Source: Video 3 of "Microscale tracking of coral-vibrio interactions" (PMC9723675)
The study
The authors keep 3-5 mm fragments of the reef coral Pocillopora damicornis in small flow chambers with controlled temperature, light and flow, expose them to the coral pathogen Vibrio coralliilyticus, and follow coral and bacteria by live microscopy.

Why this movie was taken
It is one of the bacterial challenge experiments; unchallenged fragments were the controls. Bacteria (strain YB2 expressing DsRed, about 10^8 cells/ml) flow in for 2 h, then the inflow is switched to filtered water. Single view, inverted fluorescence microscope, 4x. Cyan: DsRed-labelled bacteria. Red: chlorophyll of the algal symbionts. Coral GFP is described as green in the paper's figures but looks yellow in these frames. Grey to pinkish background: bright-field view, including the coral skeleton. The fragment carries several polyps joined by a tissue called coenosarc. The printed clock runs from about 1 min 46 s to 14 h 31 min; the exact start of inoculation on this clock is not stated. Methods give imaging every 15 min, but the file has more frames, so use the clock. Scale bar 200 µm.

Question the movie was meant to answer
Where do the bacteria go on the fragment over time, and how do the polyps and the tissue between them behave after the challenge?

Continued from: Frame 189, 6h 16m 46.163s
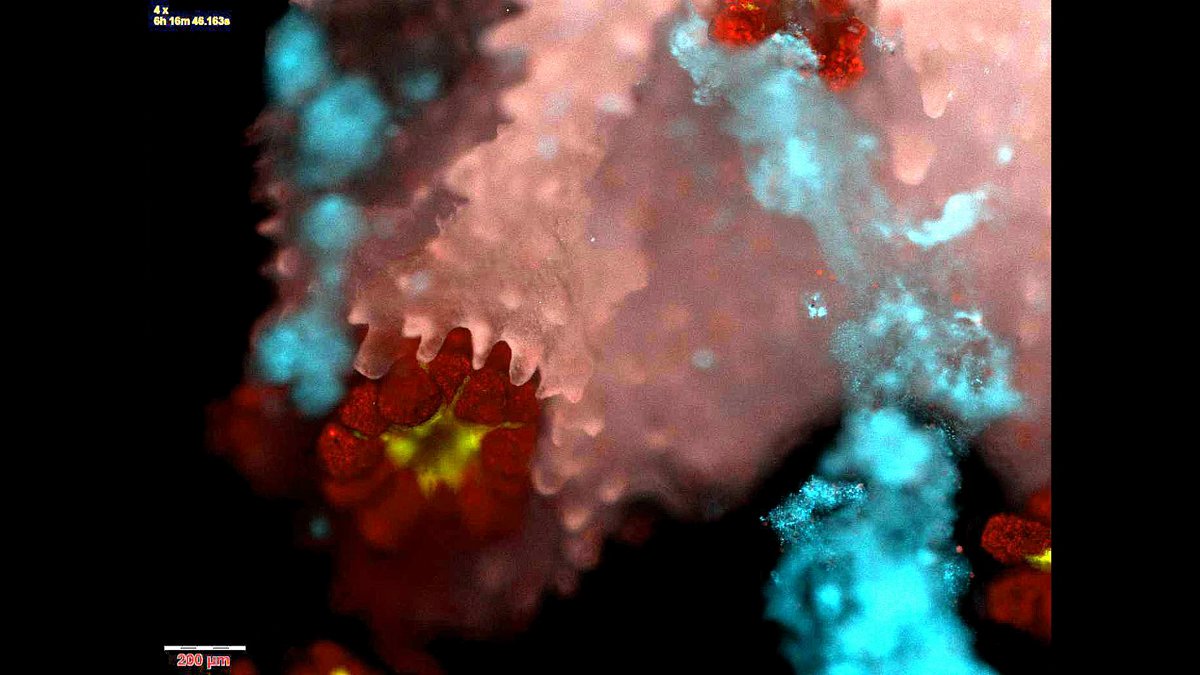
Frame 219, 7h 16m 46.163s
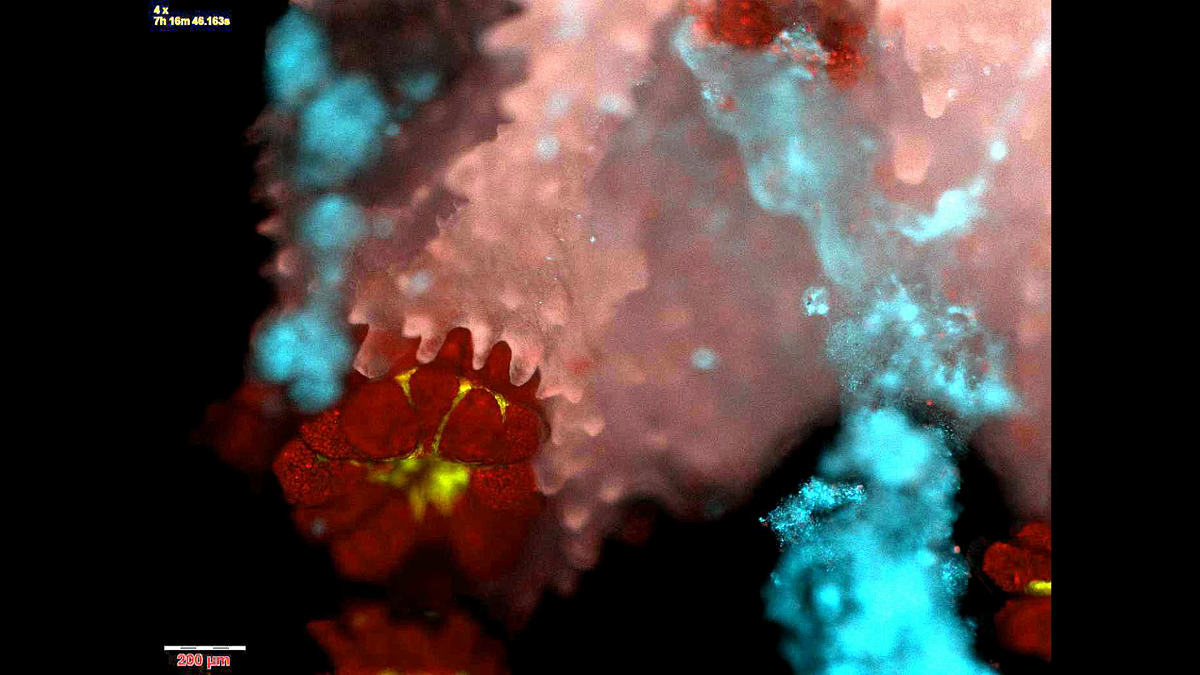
The lowest polyp inflates again, so it still has a working body wall and can hold pressure long after the visible coenosarc was lost. GFP lines sharpen between its tentacle bases by 6 h 46 min. Then, between 7 h 1 and 7 h 16 min, the tentacles swell and crowd together, the whole polyp broadens from about 560 to 650 µm, and its GFP disc is partly covered. Fluid moving from the gut cavity into the hollow tentacles would explain this, though tilting may add to it. It remains beside its original spines, so there is no sign of release.

The third polyp is taking a different course. Its GFP is now absent, its tentacle outlines blur into algae-rich clumps and it moves less from one image to the next, while skeleton nearby stays sharp. That suggests failing tissue rather than a general focus change, although the lobes alone could have shifted in depth.

A polyp below the lowest one rises into view by 6 h 46 min, showing a bright GFP rim that is mostly hidden again by 7 h 1 min, as bending or loosening would produce. Most DsRed stays in the large deposits, but fine fixed points are slowly increasing on the bare skeleton. The inflating polyp gains no bacterial coat.

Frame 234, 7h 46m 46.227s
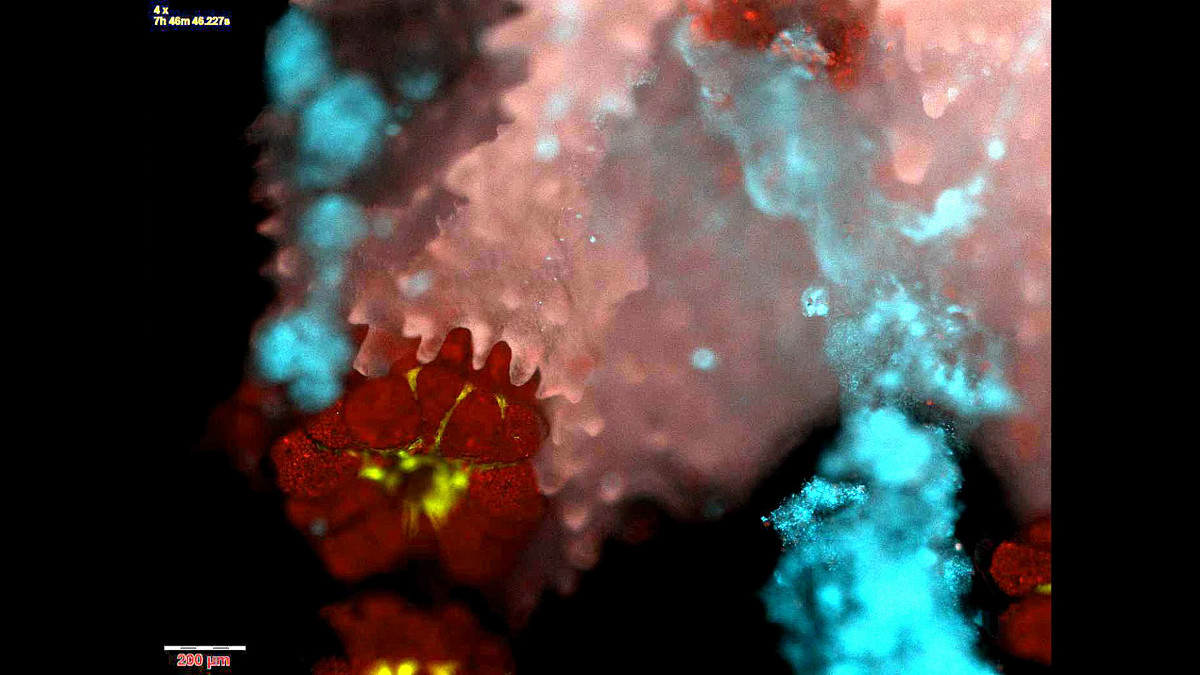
The lowest polyp is cycling its body volume, another sign that its muscles and internal hydraulics still work nearly five hours after the visible coenosarc was lost. By 7 h 31 min its outline has drawn in, mostly on the side away from the exposed spines, and its tentacles look smaller. By 7 h 46 min it has swollen back to about its former width, and its GFP disc has spread into separate patches around a dark centre. That centre is probably the opened mouth, which would let water in to refill the gut cavity, but a change in disc tilt could look similar. No DsRed emerges from it.

The third polyp has almost stopped moving and shows no GFP, only indistinct algae-rich lobes, so it is probably dying in its cup.

The polyp below rises again, bringing bright GFP back into view by 7 h 46 min, so its earlier concealment was reversible. The polyp at the far margin slips slightly farther out of view. Large DsRed deposits stay put, but fine DsRed points on the bare ridge now number about a dozen and sit in fixed places, and a faint DsRed haze spreads over skeleton beside the mucus sheet. Bacteria probably multiply or settle there; no polyp gains a coat.

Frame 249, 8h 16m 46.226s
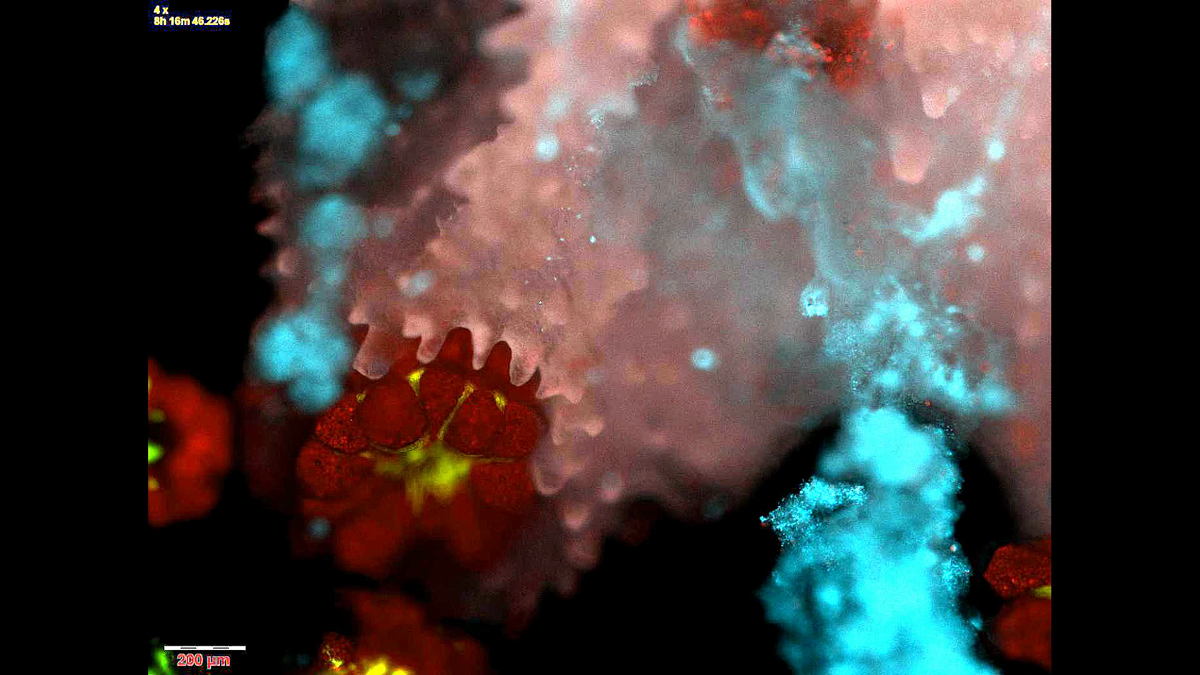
At least one polyp now lies in open water beyond the fragment, a strong sign of bail-out. Between 8 h 1 and 8 h 16 min an algae-rich ring with a GFP-marked, dark centre, probably its oral disc and mouth, appears past the margin with no visible tissue or skeleton linking it to the colony. A second GFP patch arrives near the lower margin. Either could be the polyp that left the emptied cup or a neighbour, but an out-of-view attachment is possible and no polyp is seen letting go. The newcomer keeps its form and algae and carries no obvious DsRed coat.

The lowest polyp contracts again: by 8 h 1 min its outer side draws in and its GFP patches close over the dark centre, as a shutting mouth or tilting disc would do, and by 8 h 16 min it is narrower still. The polyp below rises slightly, then shifts and partly withdraws. The third polyp stays motionless, without GFP.

The large DsRed deposits stay put while the polyps move. Meanwhile diffuse DsRed over the bare skeleton keeps strengthening near the mucus sheet, so the bacteria gain ground on dead surface rather than on moving polyps.

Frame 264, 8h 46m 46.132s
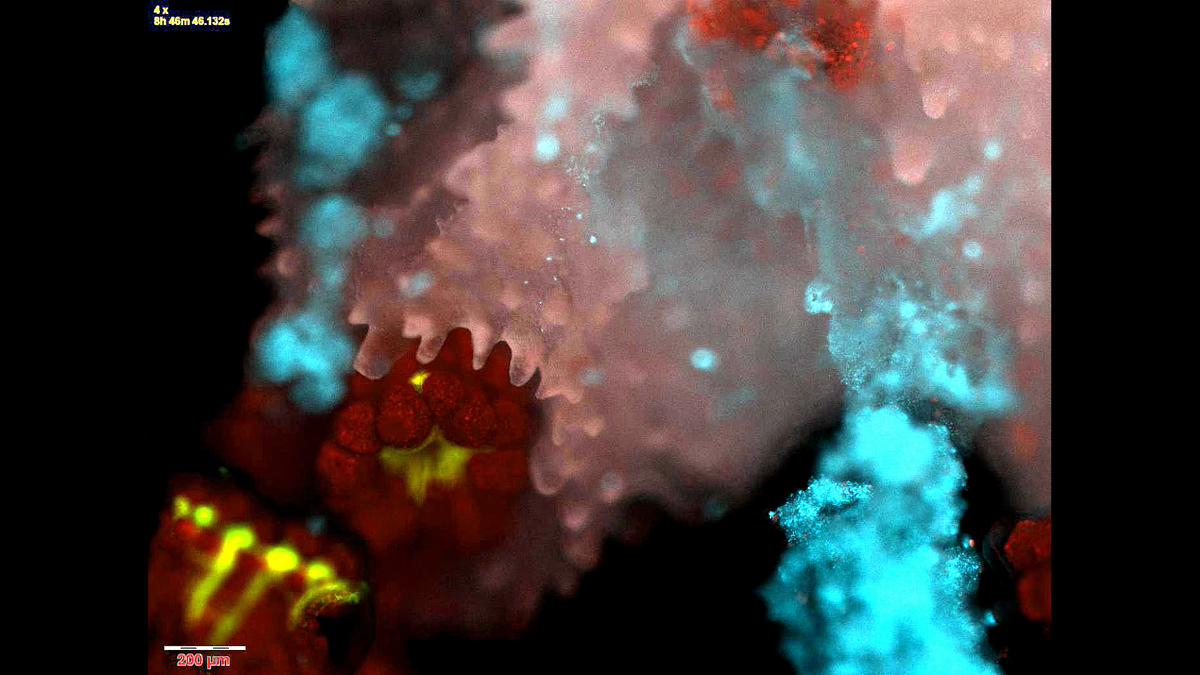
Intact polyps keep moving at the fragment margin. By 8 h 31 min a large one rises into side view beside the lowest polyp, with tentacles toward the fragment, a row of GFP spots probably at the tentacle bases, and GFP bands along its column, perhaps following the internal partitions (mesenteries). It is probably the polyp below, whose earlier position is now empty, but the newly arrived GFP patch is another candidate. By 8 h 46 min it has sunk and tilted slightly. Its base is out of view, so a long bending column and a released polyp both remain possible.

The ring-shaped polyp seen in open water is mostly out of view by 8 h 31 min and gone by 8 h 46 min, as expected of a loose polyp, though an unseen tether could also swing it.

The lowest polyp stays contracted, its tentacles smaller. Its GFP disc opens around a dim centre, then partly closes, so the probable mouth still works. No polyp gains an obvious DsRed coat, but the bare skeleton does change: fixed DsRed points and the haze beside the mucus sheet both strengthen, probably bacteria growing or spreading in mucus on surface the coral has lost.

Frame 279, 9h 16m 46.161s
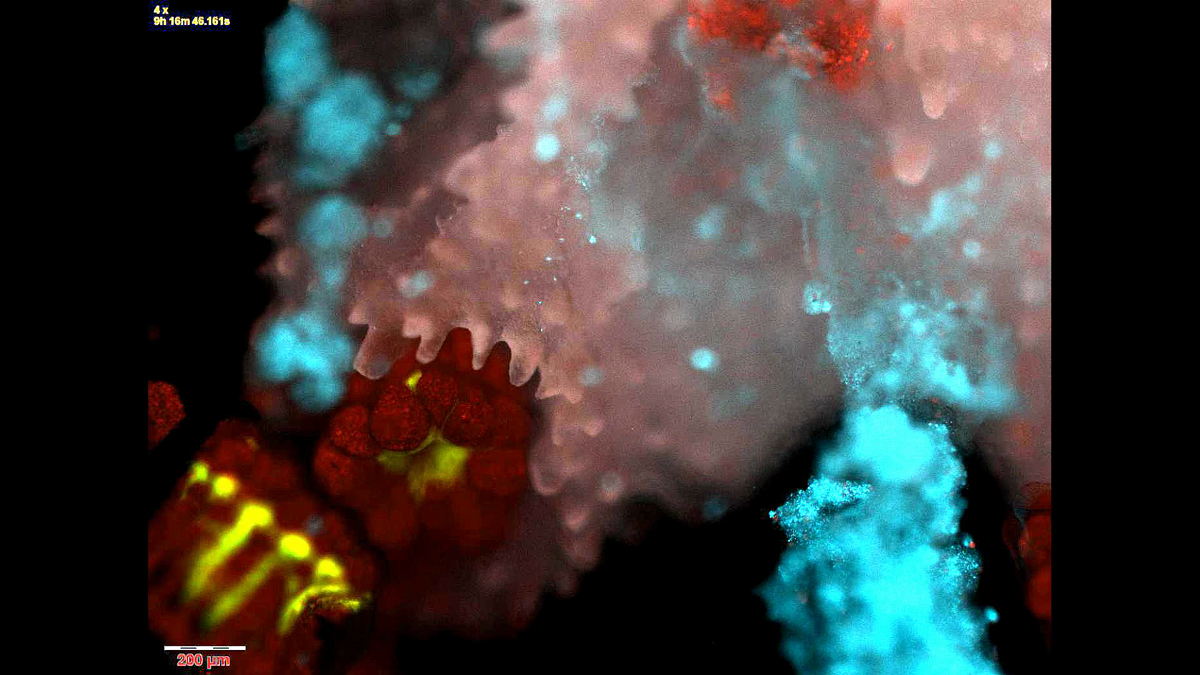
The side-view polyp swings away and comes back, which suggests it is tethered or actively flexing rather than simply drifting off. By 9 h 1 min it has dropped away from the lowest polyp and straightened, leaving its tentacle crown and GFP row at the field edge. By 9 h 16 min it has risen and tilted back near its former pose, its GFP bands again visible. Uneven contraction of muscles along its column could bend it this way, though flow could rock a loosened polyp. Its crown faces the fragment while its column runs out of view away from it, so its attachment remains unknown.

A speckled, algae-rich piece appears beyond it by 9 h 16 min, perhaps a tentacle tip or another polyp. The lowest polyp holds its place; its tentacles press together slightly and its GFP disc narrows, a modest change in inflation or tilt. The far marginal polyp partly withdraws.

The mucus-bound DsRed neither follows these movements nor visibly coats the polyps, and the bare skeleton shows no regrowing tissue.

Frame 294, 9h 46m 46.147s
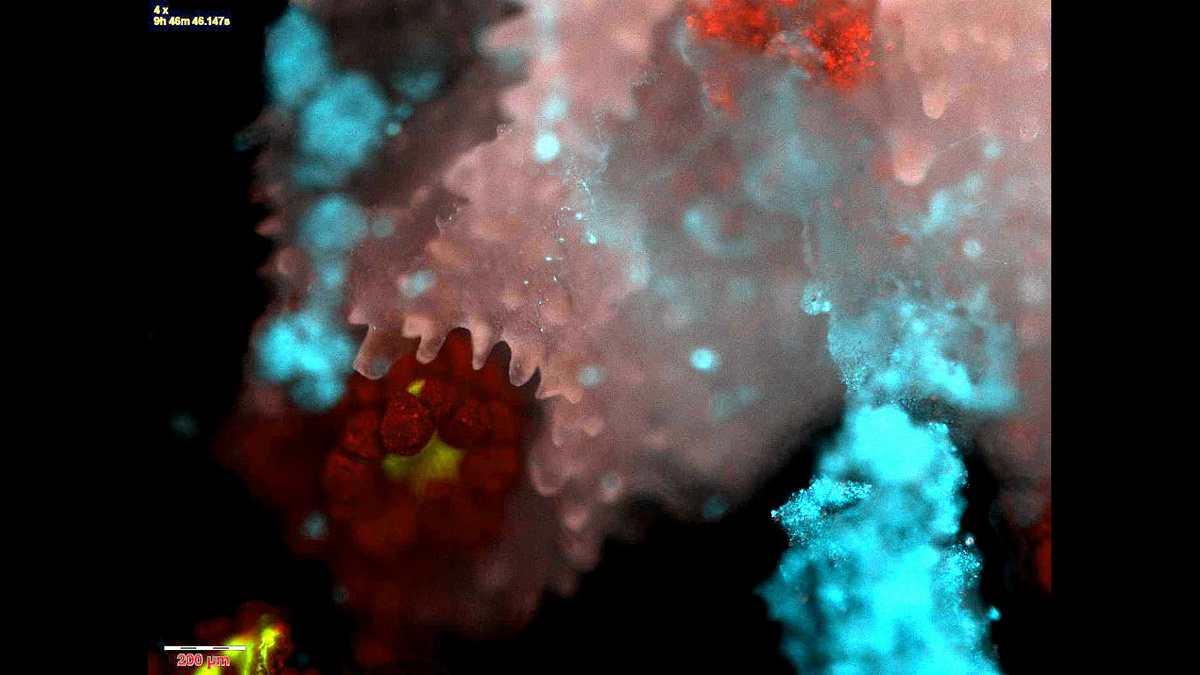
The side-view polyp turns and then nearly leaves the field, still in the intact form expected of bail-out rather than tissue breakdown. By 9 h 31 min its crown and GFP row have rotated together and moved away from the lowest polyp, with the bands keeping their spacing. Whole-body pivoting therefore fits better than local bending of the visible column. By 9 h 46 min only a GFP-marked tip remains. Its repeated swings could reflect a loosened polyp rocking in flow or a hidden tether, and its base remains unseen.

Its departure uncovers blurred, algae-bearing tissue beside the lowest polyp, either that polyp's deeper body or another polyp behind it. The lowest polyp draws its outer side in slightly and its GFP disc narrows, a mild contraction or tilt. The third polyp, by contrast, is an immobile heap of bright algal grains without tentacle outlines or GFP, as a dead or dying polyp would look.

A faint DsRed spot that seemed to lie on the moving polyp stays put, so it was not attached to it. On the bare ridge, DsRed points have multiplied to more than twenty in fixed positions, with diffuse DsRed around them, while the polyps stay free of a visible coat.

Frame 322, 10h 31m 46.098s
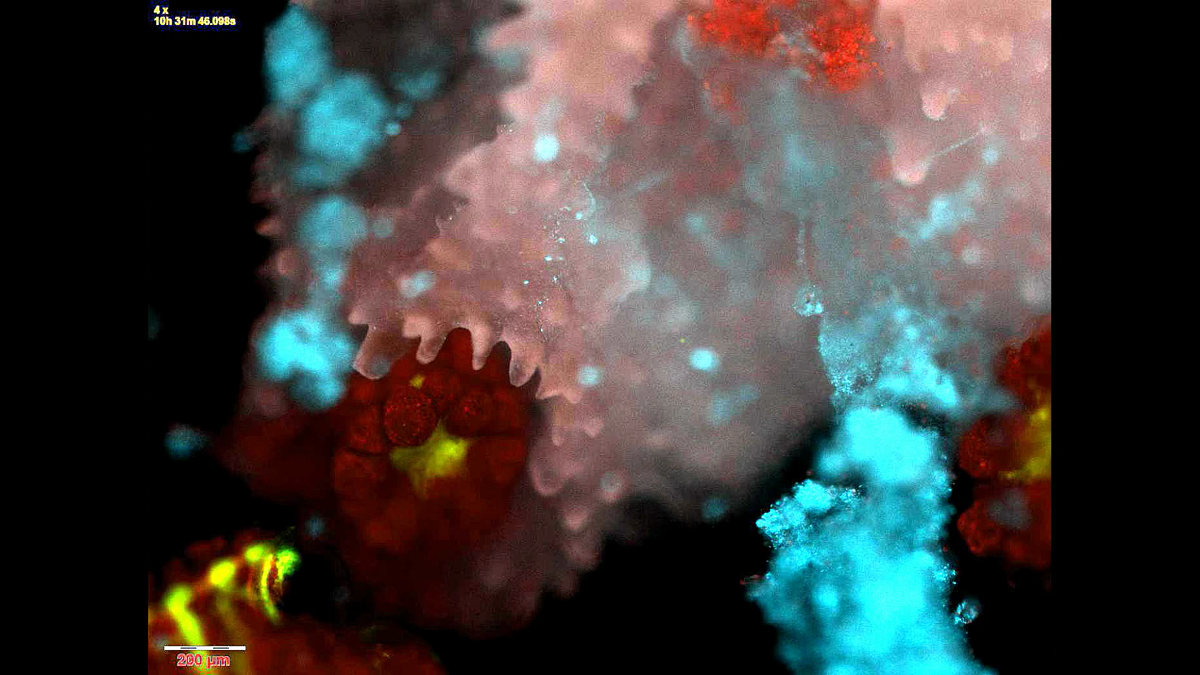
The lowest polyp runs another inflation cycle, so its hydraulics and muscles still work more than seven hours after the visible coenosarc was lost. By 10 h 1 min its tentacles swell and its GFP disc stretches; by 10 h 31 min both have drawn in again, probably as water leaves the gut cavity.

Around it, intact polyps keep moving. The side-view polyp's GFP tip disappears by 10 h 1 min, but a GFP-banded crown is back beside the lowest polyp by 10 h 16 min, then tilts and sinks. If it is the same animal, repeated return favours a tether or confinement over free drift. At the far margin, a GFP-marked polyp enters by 10 h 16 min, and by 10 h 31 min one farther up shows tentacle-like lobes around a GFP centre. Loosening fits bail-out, but no base is visible. The third polyp's algal heap stays still.

As the newcomer arrives the marginal DsRed mass shifts about 15-20 µm away, perhaps pushed, and the film above it narrows. Dim patches over the newcomer could be DsRed or overlying material. Diffuse DsRed over the bare skeleton stops rising at about its highest level so far, while the fixed points on the ridge persist.

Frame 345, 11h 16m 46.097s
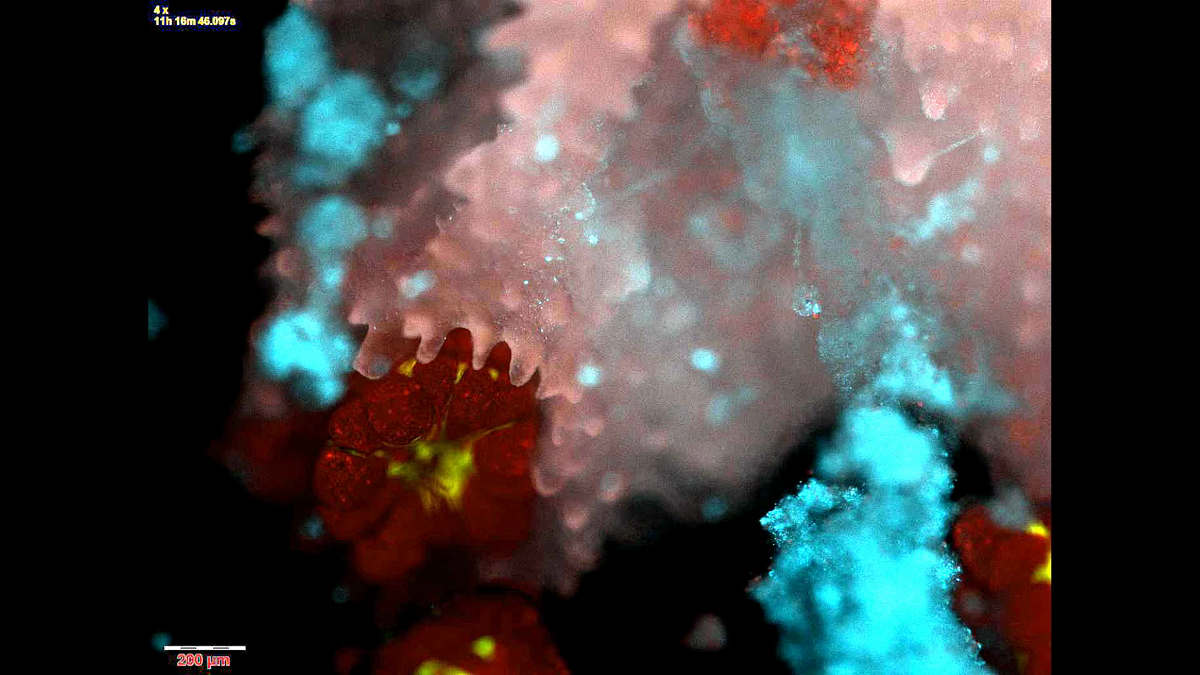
The lowest polyp inflates and, unlike in its recent cycles, stays inflated, so its body wall and muscles can still hold pressure more than eight hours after the visible coenosarc was lost. By 10 h 46 min its tentacles have swollen and crowded together, and GFP-marked lines run between their bases toward the disc. This form persists to 11 h 16 min, probably with the gut cavity filled and little water escaping through the mouth.

The neighbours remain mobile. The GFP-banded crown leaves by 10 h 46 min as a polyp appears directly below the lowest one, where GFP spots become clearer; this could be the same animal turned to a new angle. The polyp at the far margin drops away, then partly returns by 11 h 16 min. One dim patch that seemed to overlie it stays put, so that patch was not a bacterial coat on the polyp.

The DsRed film above the marginal mass narrows, yet the clump beside the lowest polyp is slightly brighter and nearly saturates the image. Fixed DsRed points remain numerous on the bare ridge, showing bacteria established on skeleton though not visibly on polyps. The third polyp's motionless algae begin to dim.

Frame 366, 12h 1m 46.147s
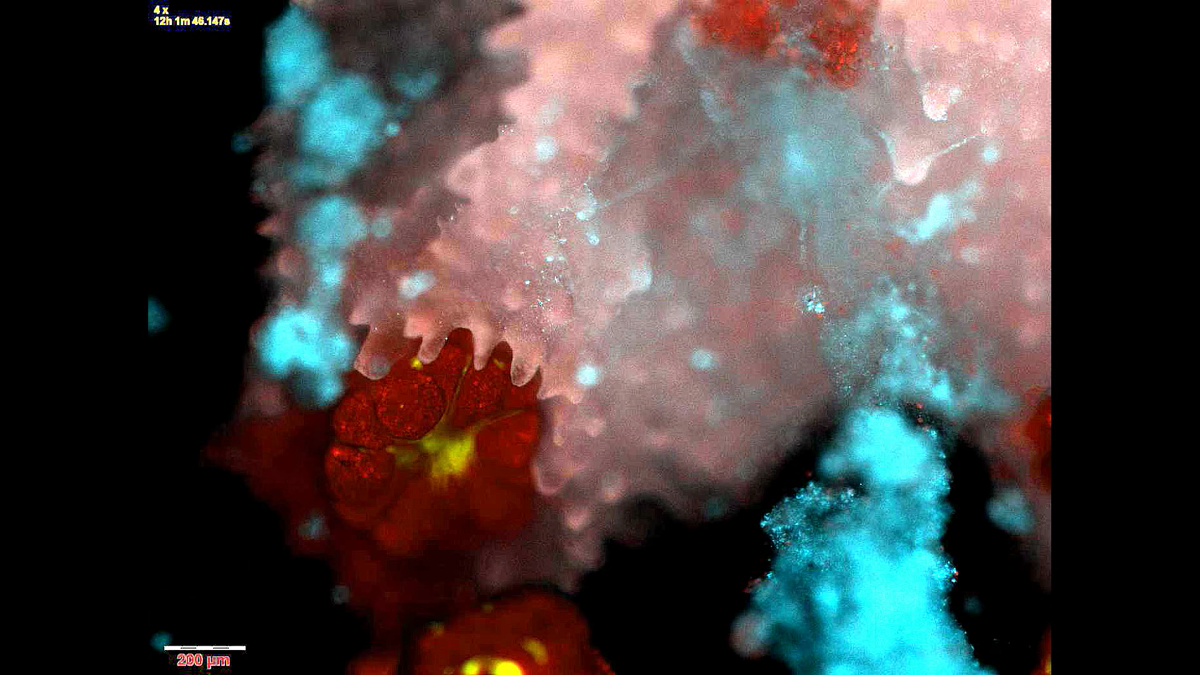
The fragment itself briefly shifts, and this reveals what the bacteria are attached to. At 11 h 31 min the skeleton and polyps are displaced by roughly 30-70 µm and partly out of their earlier focus; by 11 h 46 min they are back. Fine DsRed points on the bare ridge move with the skeleton, so those bacteria sit on it. The edge clumps, the rounded spots and most of the marginal mass stay put, so they are probably anchored to the chamber wall instead.

The lowest polyp's sharp, star-shaped GFP disc at 11 h 31 min is partly due to this shift. Its contraction is real, because it narrows from about 540 µm at 11 h 16 min to 475 µm at 11 h 46 min with the fragment back in place, and by 12 h 1 min it widens to about 520 µm with rounded tentacles, suggesting refilling.

The polyp below disappears by 11 h 31 min as a GFP-marked ring emerges at the fragment's lower corner, then a crown is back beneath the lowest polyp at 11 h 46 min. One loosened polyp swinging, or two polyps, would fit, and the displaced fragment may contribute. The far marginal polyp first looms larger, then mostly withdraws. None carries a visible DsRed coat. The third polyp's algal remains do not resume movement of their own.

